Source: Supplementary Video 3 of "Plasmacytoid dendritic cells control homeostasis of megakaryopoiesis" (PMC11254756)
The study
The authors use intravital two-photon microscopy, cell depletion and sequencing in mice to study how bone marrow megakaryocytes (MKs, the cells that make platelets) and their progenitors are maintained, and whether immune cells have any part in it.

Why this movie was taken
To film plasmacytoid dendritic cells (pDCs) and the megakaryocytic lineage together in the skull (calvarial) marrow of a living, anaesthetised Vwf-eGFP mouse. Green: VWF-eGFP, labelling MKs and their progenitors. Magenta: pDCs, labelled by intravenous anti-SiglecH-PE antibody shortly before imaging. The blue signal on the left is not identified in the caption. Left panel: maximum intensity projection of the raw data. Right panel: 3D rendering of the same field, with MKs as green surfaces, pDCs as magenta spots and magenta lines that appear to be their tracks. Stacks are about 30-40 µm deep, one per minute; printed clock 0 to 19 min. Scale bar 50 µm. No treatment is stated for this movie; probably untreated, but this is unsure.

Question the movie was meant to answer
How do pDCs and MKs each behave over these minutes, and how are they placed relative to each other?

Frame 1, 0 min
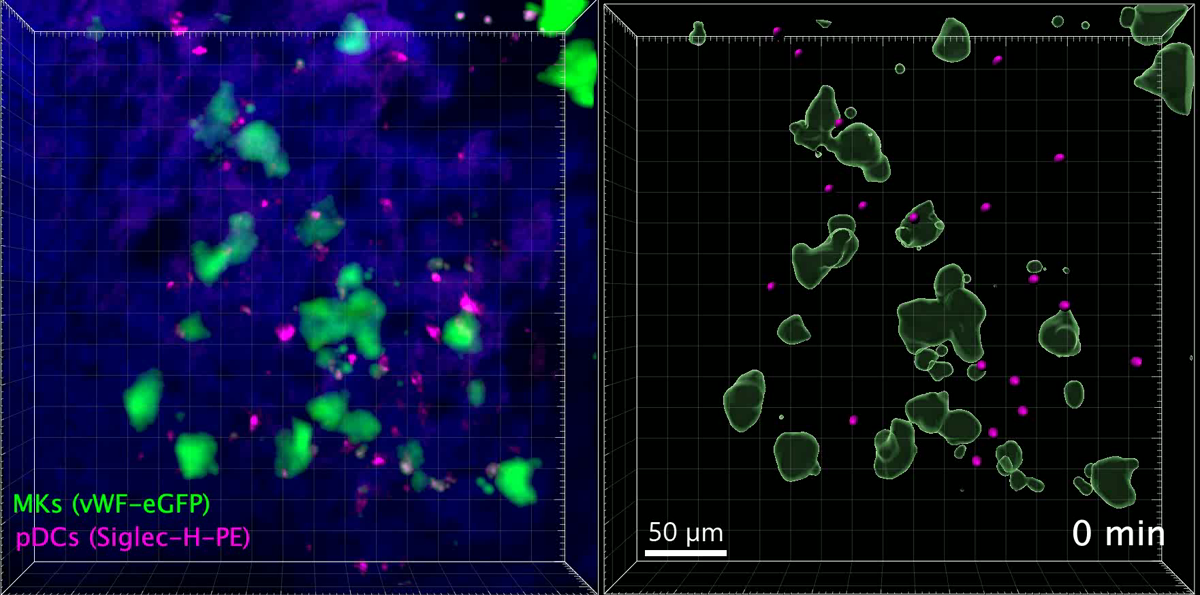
The marrow is maintaining a standing population of megakaryocytes (MKs), large polyploid cells that normally lie against sinusoids and extend proplatelets into the blood. Because MKs are used up in making platelets, stem cells and VWF-expressing progenitors must replace them. Plasmacytoid dendritic cells (pDCs) share this space; in other work they sense nucleic acids through TLR7 and TLR9 and release type I interferon, which can act on haematopoietic progenitors. A pDC that patrols the marrow could therefore, in principle, monitor MKs and influence their replacement, and the movie tests whether the two behave and sit in a way that allows this.

At the start, VWF-eGFP marks many rounded or lobed MKs roughly 20-40 µm across, with a larger central mass that is probably several cells pressed together. The smaller eGFP bodies beside it could be progenitors, MK fragments or the tips of deeper cells. SiglecH-labelled pDCs, only about a cell diameter of 10 µm or less, are dispersed between the MKs, and several lie beside or over one, including a bright group next to the MK at the right of the close-up. Projection through 30-40 µm can make separated cells seem to touch, and the pale double-signal spots could be overlap, autofluorescence or ingested material. One time point cannot yet show motility or lasting contact.

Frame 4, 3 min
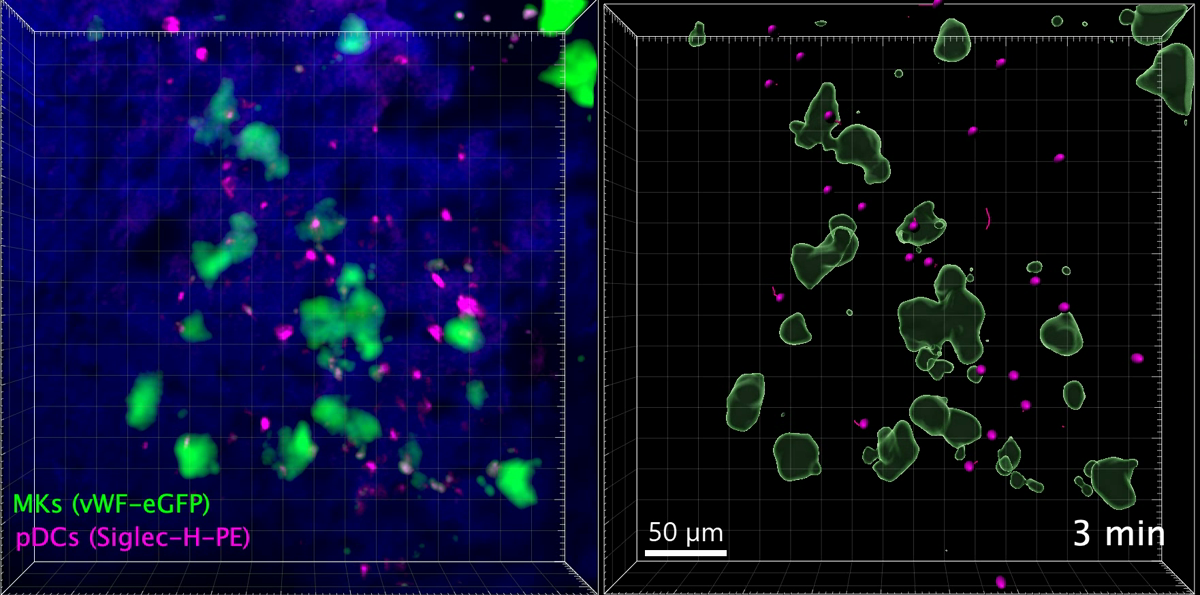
The two populations now separate by behaviour: MKs stay anchored while some pDCs crawl slowly between them. Over three minutes the large MKs hold position and overall shape, as expected of big cells fixed in the marrow; the small changes in their rendered edges and fragments are no evidence of proplatelet release.

A few pDCs move about 5-8 µm, roughly 2-3 µm/min, including one near the lower MKs that shifts toward its neighbour and one that creeps 5-6 µm across the upper MK while staying over it. That pace suggests actin-driven crawling through the tissue rather than transport in blood. Many other pDCs barely move, and those beside the right-hand MK and to the left of the central cluster keep their places. This fits retention by adhesion or local cues, but crowding or projection overlap could look the same.

A bright pDC among the small eGFP bodies under the central cluster is lost within the first minute, probably out of the imaged depth. Two others become detectable between the upper MK and central cluster and draw closer together; they may have entered the imaged depth or simply brightened. Three minutes cannot yet show attraction to MKs.

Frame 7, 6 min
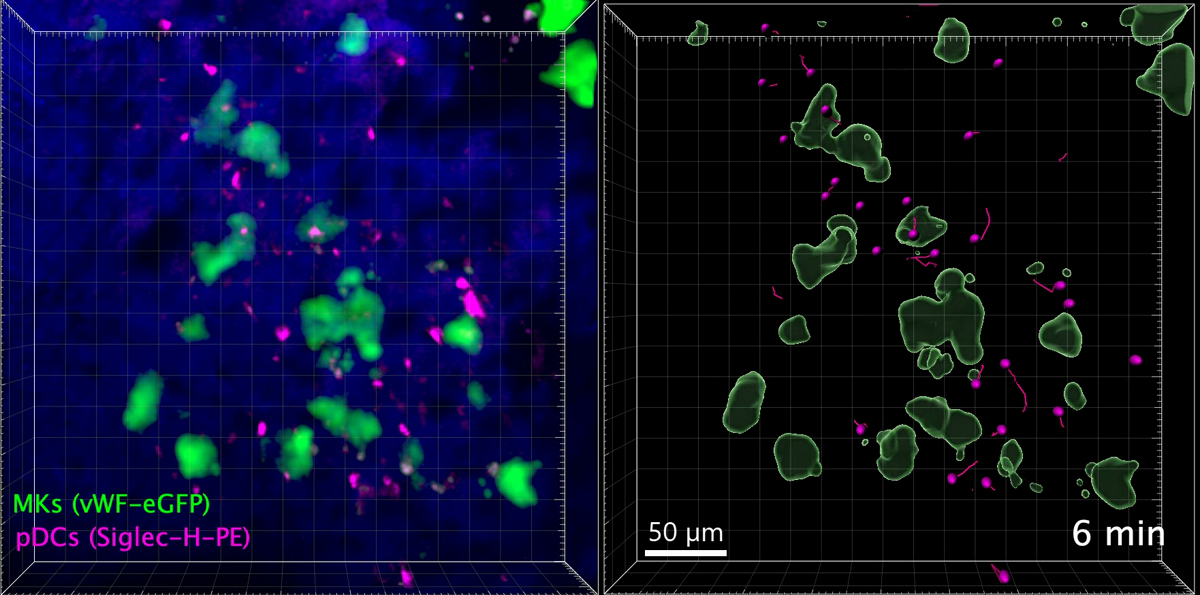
The pDCs look like stop-and-go amoeboid patrollers, crawling through the spaces between stationary MKs. One pDC below the central MK cluster advances about 14 µm in two minutes, near 7 µm/min, faster than the 2-3 µm/min noted earlier and close to the average reported for pDCs in uninfected mouse tibial marrow (PMC9648966). Its last step ends where a neighbouring pDC sat and only one spot remains, so the tracker may have merged the two.

Another pDC leaves a small eGFP body near the right-hand MK, covers about 12 µm in a minute, then slows near the pDC still held beside that MK. Slowing there could reflect adhesion or a local chemokine cue such as CXCL12, though crowding would do the same. The pDC over the upper MK creeps another 5 µm or so toward that cell's lower edge. Between this MK and the central cluster, tracked pDCs zigzag within a short stretch and only one is bright by 6 min.

Other pDCs head away from MKs, which argues against general attraction. The MKs keep their positions and outlines, so encounters, if real in depth, come from pDC movement.

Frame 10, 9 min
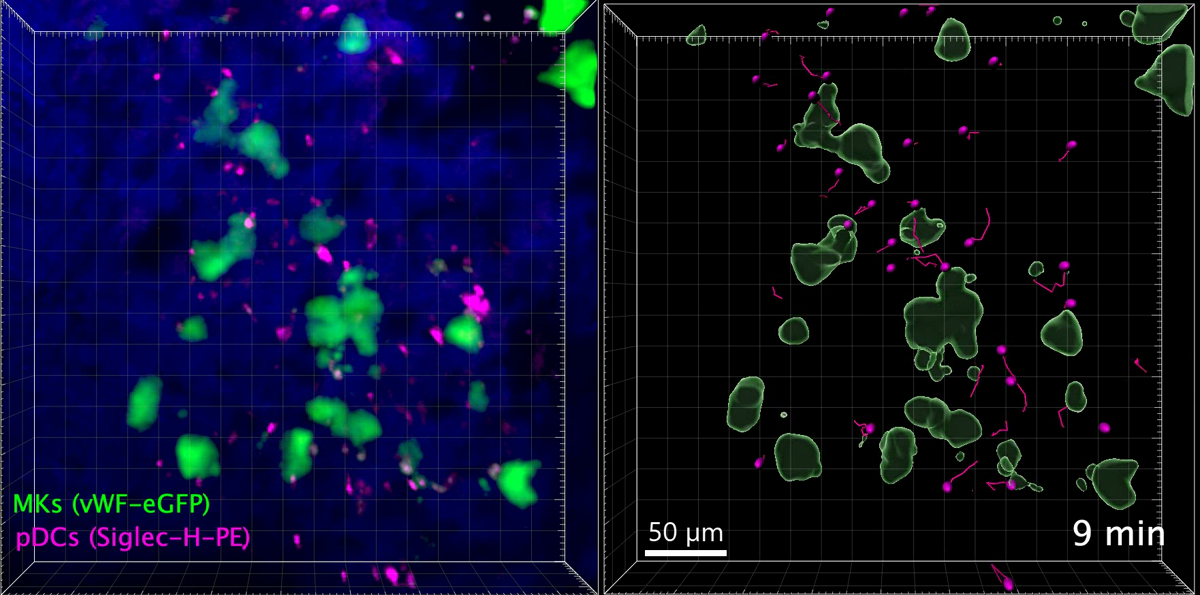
PDC contacts with MKs are proving temporary for some cells and lasting for others, while the MKs stay in place. The bright pDC overlying the MK just above the central cluster slides off its lower edge, travelling about 15 µm in three minutes. It speeds up from roughly 3-4 to 7-8 µm/min and elongates as it leaves, as a crawling cell would when adhesion loosens and actin-driven motility takes over. So its earlier slow creep over the MK, under 2 µm/min, was a lingering visit, not permanent attachment. A second pDC ahead of it moves about 10 µm and reaches the upper tip of the central cluster, so the route between these MKs carries traffic in real time.

The pDC flanking the right-hand MK does not move, and its bright neighbours draw into one compact, irregular clump. Local adhesion or chemokines could hold them, but crowding would look similar, and the tracked spots do not follow the clump cleanly. Brief visits would let few pDCs sample many MKs, though sensing itself is not visible here.

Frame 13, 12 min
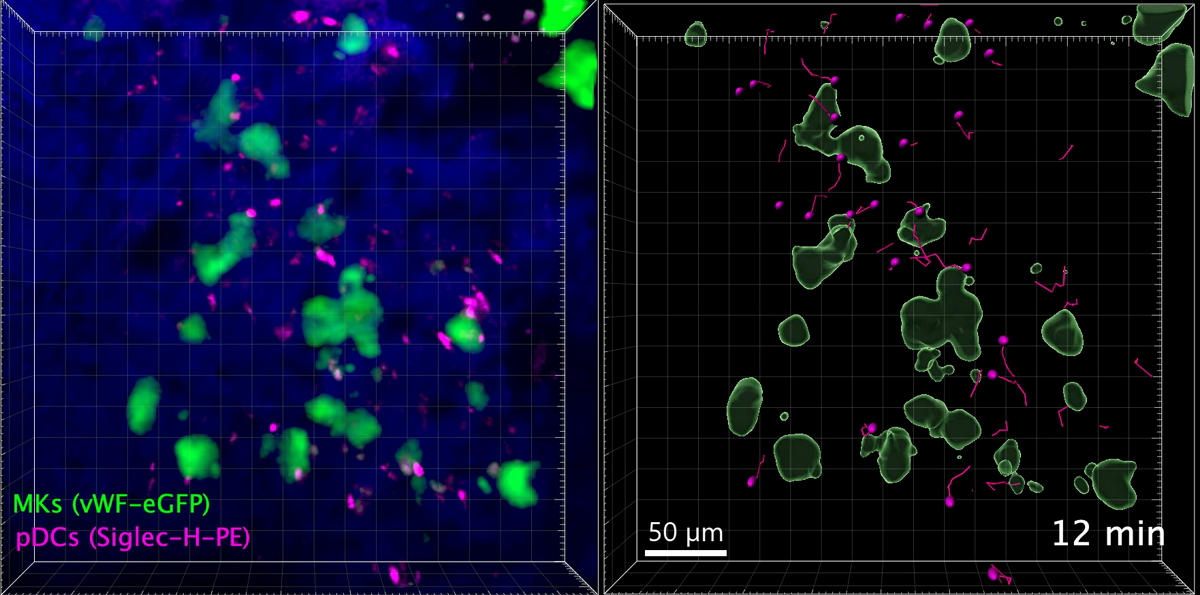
The pDCs keep switching between pausing and crawling, and one now appears to probe along an MK surface. The pDC that reached the upper tip of the central cluster creeps across it, about 13 µm in three minutes at 4-5 µm/min. That fits adhesive crawling, though it may lie above or below the cluster. Another pDC, to the right of this cluster, barely moves at first, then speeds up to about 7 µm/min toward the small eGFP bodies beneath the cluster. A third pauses, then heads away from the lower MKs at about 5 µm/min, so there is still no general attraction.

Beside the right-hand MK, the compact pDC clump loosens into several pieces along the cell's edge, so the clump was a temporary arrangement. The pDCs remain in the raw signal although their tracked spots vanish, meaning the tracker lost them. MKs stay anchored; brief splits and joins of their surfaces are segmentation changes, not proplatelet release.

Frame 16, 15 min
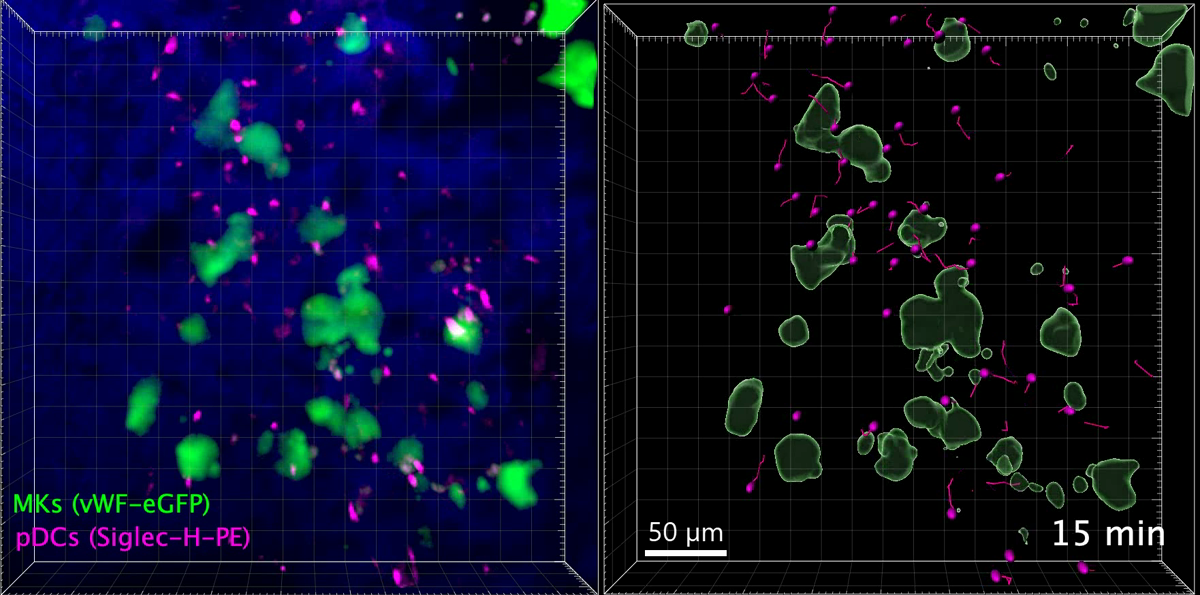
The pDCs keep cycling between crawling and pausing, and one now returns to an MK it had left. The bright pDC that slid off the MK above the central cluster stopped midway, and in these three minutes it turns back, covering about 9 µm to reach that cell's lower edge again. A repeat visit is thus seen directly, at least in projection. Elsewhere, the pDC heading for the small eGFP bodies beneath the cluster slows from about 7 to under 2 µm/min next to one, and the pDC at the cluster's upper tip stops there. Such slowing fits adhesion or a local stop signal, though other pDCs crawl away from MKs at 2-5 µm/min.

At the right-hand MK, the flanking pDC climbs about 10 µm from the lower flank onto the MK's upper half, where the labels overlap. It probably slid over the surface; overlap in depth is an alternative, and uptake cannot be shown.

Bright pDCs rise abruptly from about 25 to 45, mainly in the upper marrow. Stationary MKs and pale bodies show no matching jump, so the cause is open: cells moving in, or a slight depth change. In the lower row an eGFP body appears at 14 min where a pDC had sat, and enlarges. The large MKs stay anchored.

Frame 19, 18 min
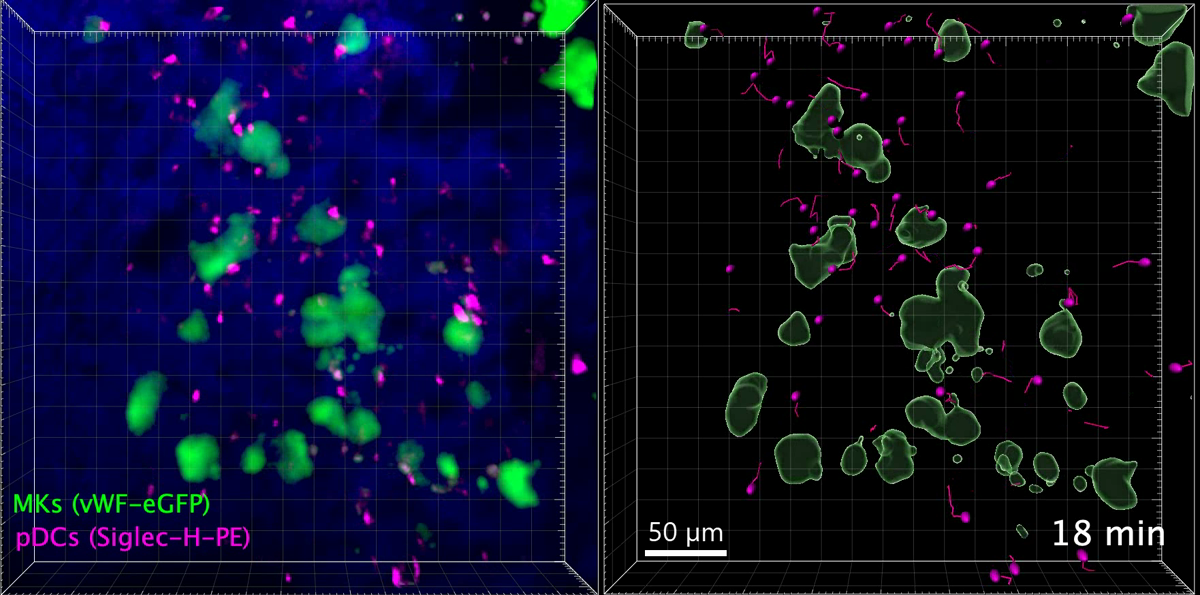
Two smaller eGFP-positive cells in the lower row now change place while the large MKs around them stay anchored. One, which appeared at 14 min, brightens and travels about 18 µm in three minutes, up to 10 µm in one of them. The other, a faint oval beside a lower MK, enlarges, touches that MK, then lies apart from it about 11 µm away as a bright rounded cell with a thin tail pointing back. At roughly 15 µm across they may be motile VWF-positive progenitors or small MKs. Movement through depth probably explains part of their brightening, and the second could instead be an MK protrusion or fragment.

The pDCs beside the right-hand MK slide back off it, so even this long-held contact is a moving one. The brightest retreats about 8-10 µm, most of it in the first two minutes, from the MK's upper half to its upper rim, where a neighbour joins it. The MK's eGFP and outline persist throughout, with no visible sign that its substance is lost; this fits surface sliding or overlap in depth.

Pauses elsewhere differ in length: the pDC at the central cluster's upper tip leaves at about 3 µm/min, while the one beside the small eGFP body below barely moves. The pDC that had returned to the upper MK is lost from view, and a bright one enters from the right margin.

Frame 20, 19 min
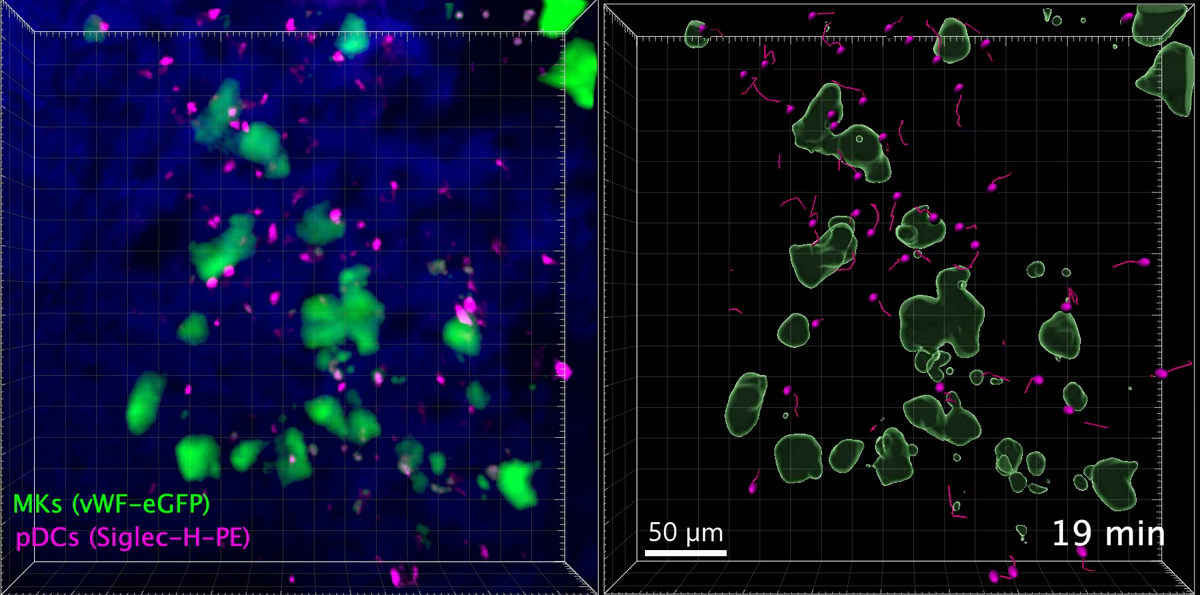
Both smaller eGFP cells in the lower row keep moving while the large MKs stay anchored, which supports motile VWF-positive cells over a simple change of focus. One continues the same way for about 7 µm but dims and shrinks, so it is probably also leaving the imaged depth. The other moves about 6 µm farther from the lower MK, grows brighter and takes a teardrop shape with its tail trailing, as a crawling cell would. A bulk focal shift would not be expected to move the two in their own directions, dimming one and brightening the other. A detached MK fragment carried along remains possible for the second.

The pDCs end as a mixed population of crawlers and lingerers. The one that entered from the right margin advances about 10 µm in this last minute, the fast end of its amoeboid range, and another moves about 5-6 µm toward the oval MK at the lower left. The two brightest pDCs at the right-hand MK stay on its upper rim while a smaller neighbour fades, so their slide off this cell has stalled and proximity persists.

A pDC signal brightens over one lower MK, while a tracked pDC in the lower marrow is lost; movement in depth explains these as well as new contacts do. The movie does not show sensing or signalling.

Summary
The marrow holds large, slowly replaced MKs in place while small pDCs move through the spaces between them. MKs make platelets and must be replenished by VWF-positive progenitors; pDCs are known from other work to sense nucleic acids and release type I interferon. From 0 to 19 min, the large MKs keep their positions and general outlines, in line with the 0.4 µm/min reported for skull MKs (PMC5527048), and no convincing proplatelet release appears.

Many pDCs alternate between pausing and crawling at about 2-8 µm/min, averaging near 3 µm/min, with occasional steps near 10-12 µm in a minute, as expected of amoeboid cells. By 6 min, tracks show both travelling and locally confined cells. From 6 to 9 min one pDC slides off an MK above the central cluster, and by 15 min it is back at that cell's lower edge; another creeps over the cluster's upper tip by 12 min. pDCs stay near the right-hand MK throughout, but rearrange: they loosen along its edge by 12 min, overlap its upper half at 15 min and gather on its upper rim at 18-19 min. Two smaller eGFP cells in the lower row move between 15 and 19 min.

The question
The movie answers partly. It clearly shows behaviour: large MKs are sessile, whereas pDCs are heterogeneous and often motile (compare 0, 6, 12 and 19 min). Their average pace is below the 7 µm/min reported in uninfected tibial marrow (PMC9648966), though one stack per minute hides short detours. Their placement is intermingled; some pDCs sit beside or over MKs, briefly or for many minutes, while others pass through open marrow or move away. In projection, about 70% of bright pDCs lie over or within 15 µm of a large MK, against about 50% of random positions in the same region, a hint of association. The right-hand MK at 6, 12, 15 and 19 min best shows prolonged proximity with changing contacts, and the upper MK a departure and return.

True contact is less certain because the view is projected through 30-40 µm and tracks break, and the same cells are counted repeatedly. Preferential association would need 3D distances compared with randomised positions. Sensing, interferon release and effects on progenitors are not visible.

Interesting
First, pDCs crowd the right-hand MK from the start, when similar MKs have few; several upper MKs gain pDCs only after 12 min. That MK may be stressed or dying, or its niche may retain pDCs. The proximity is fairly certain, the cause unknown; death markers, vessel labelling and an interferon reporter could test it.

Second, two eGFP-positive cells about 15 µm across move while their large neighbours stay put. One appears at 14 min and travels about 18 µm by 18 min; the other, faint beside a lower MK at 12-15 min, lies apart from it with a trailing tail at 18-19 min. They could be motile progenitors or small MKs. The second could instead be an MK fragment or a large protrusion like those described at marrow sinusoids (PMC6211653). That they move is fairly sure, their identity is not; deeper stacks with nuclear, vessel and progenitor labels would help.

Third, the number of bright pDCs rises from about 25 at 12 min to about 45 at 15-19 min, mainly in the upper marrow. The diffuse haze of antibody signal had already faded by about half at 6 min and then levelled off, so gradual labelling explains the abrupt rise poorly. Cells moving in, or a slight tilt or depth change, are alternatives. The increase is fairly sure, its cause is not; a genetic pDC reporter with a vascular dye would separate them.

